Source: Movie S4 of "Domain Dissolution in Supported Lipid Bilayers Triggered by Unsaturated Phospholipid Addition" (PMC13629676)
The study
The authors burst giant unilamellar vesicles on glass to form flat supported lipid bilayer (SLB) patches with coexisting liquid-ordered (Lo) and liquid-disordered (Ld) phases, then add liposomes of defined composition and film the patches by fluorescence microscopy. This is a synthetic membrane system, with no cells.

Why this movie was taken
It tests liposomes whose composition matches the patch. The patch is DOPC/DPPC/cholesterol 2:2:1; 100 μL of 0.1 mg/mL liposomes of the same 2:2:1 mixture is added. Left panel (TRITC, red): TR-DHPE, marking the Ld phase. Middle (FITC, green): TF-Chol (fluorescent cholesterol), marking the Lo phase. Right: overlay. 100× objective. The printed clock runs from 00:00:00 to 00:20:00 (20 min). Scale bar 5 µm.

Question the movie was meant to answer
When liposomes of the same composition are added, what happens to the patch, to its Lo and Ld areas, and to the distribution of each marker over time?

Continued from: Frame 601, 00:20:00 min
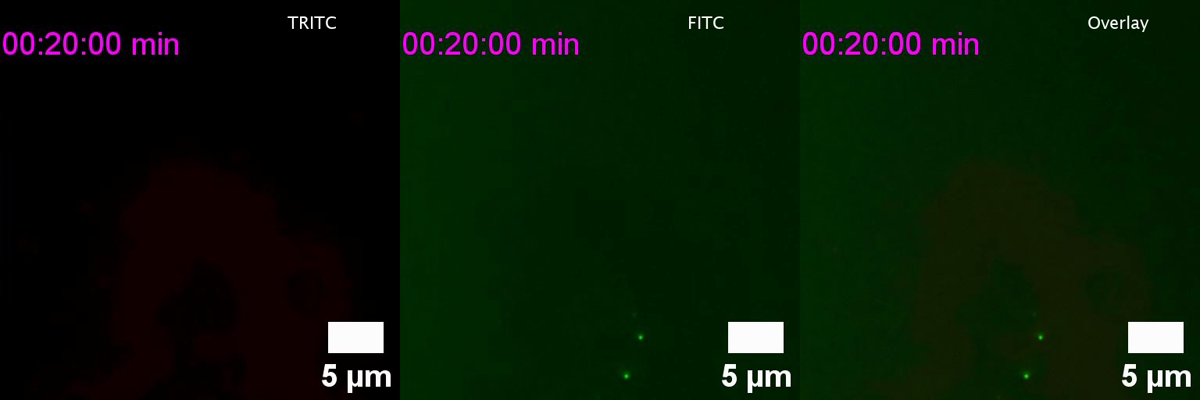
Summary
Membrane behaviour here combines liposome fusion, lateral lipid diffusion and Lo/Ld phase separation. The patch begins with a TF-Chol-rich Lo core inside a TR-DHPE-rich Ld belt, surrounded by bare glass. Within 36 s its free edge gains new membrane, probably because liposomes dock and rupture at the exposed rim. TF-Chol spreads through this membrane, while TR-DHPE largely stays in the belt. Separate membranes merge with the growing sheet, including a round phase-separated body, and by about 3.5 min no gaps remain in view.

The Ld belt meanwhile widens outward, from the first minutes, while its core boundary stays nearly fixed. Its apex lies about 0.6 µm beyond its start at 1:40, 1.5 µm at 2:48 and 4 µm at 14:44, and the Ld area of its upper part roughly triples by the end. It touches the round body from about 3:20 and is continuous with the body's Ld ring between about 5:30 and 7:30. Ld-preferring lipid probably arrives from the sheet. Growth slows steadily and is almost undetectable after 17 min. Both dyes fade: expansion dilutes TR-DHPE, and bleaching probably dominates late. TR-DHPE still marks two phases at 20:00.

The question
The movie answers this partly. Matched liposomes extend the membrane until it covers the visible glass (00:00, 01:40, about 03:24), and the original phases survive. The Ld area grows throughout (compare 00:00, 02:48, 07:08 and 14:44), while the enclosed Lo core barely changes. TF-Chol spreads through the sheet but is excluded from the belt; TR-DHPE stays mainly in the belt and dims. The sheet probably adds Lo-like area: it holds no more TR-DHPE than the core does, whereas in the companion movie with DOPC liposomes TR-DHPE fills the new membrane within a minute and the domains dissolve. A fine mixture is not excluded. By 20:00 TF-Chol barely reports sorting. Without a no-liposome control or a liposome label, causation and lipid source remain inferred.

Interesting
1. The Ld belt grows only outward, before and long after the sheet closes. Unresolved Ld domains may drain into it, or liposomes may keep delivering lipid. I am confident of the growth, but not its cause. Washing out the liposomes after closure would separate the two; atomic force microscopy could reveal small domains.

2. Isolated remnants open into compact TF-Chol islands within 4 s (1:40 and 1:48), hold their dye, then lose it abruptly (about 2:04 and 2:20) before the bright front arrives. Unlabelled bilayer may already cover that glass. The lower left also outshines the core from about 2:08, so labelled membrane out of view, perhaps part of this patch, may feed in dye. I am moderately confident. Labelling the liposomes with a third dye and imaging a wider field would test this.

3. The core keeps its irregular outline for 20 min although line tension should round it. Glass friction or pinning may hold it. I am confident of the shape, less so of the mechanism. Photobleaching recovery on each side, and repeating on a polymer cushion, would test it.

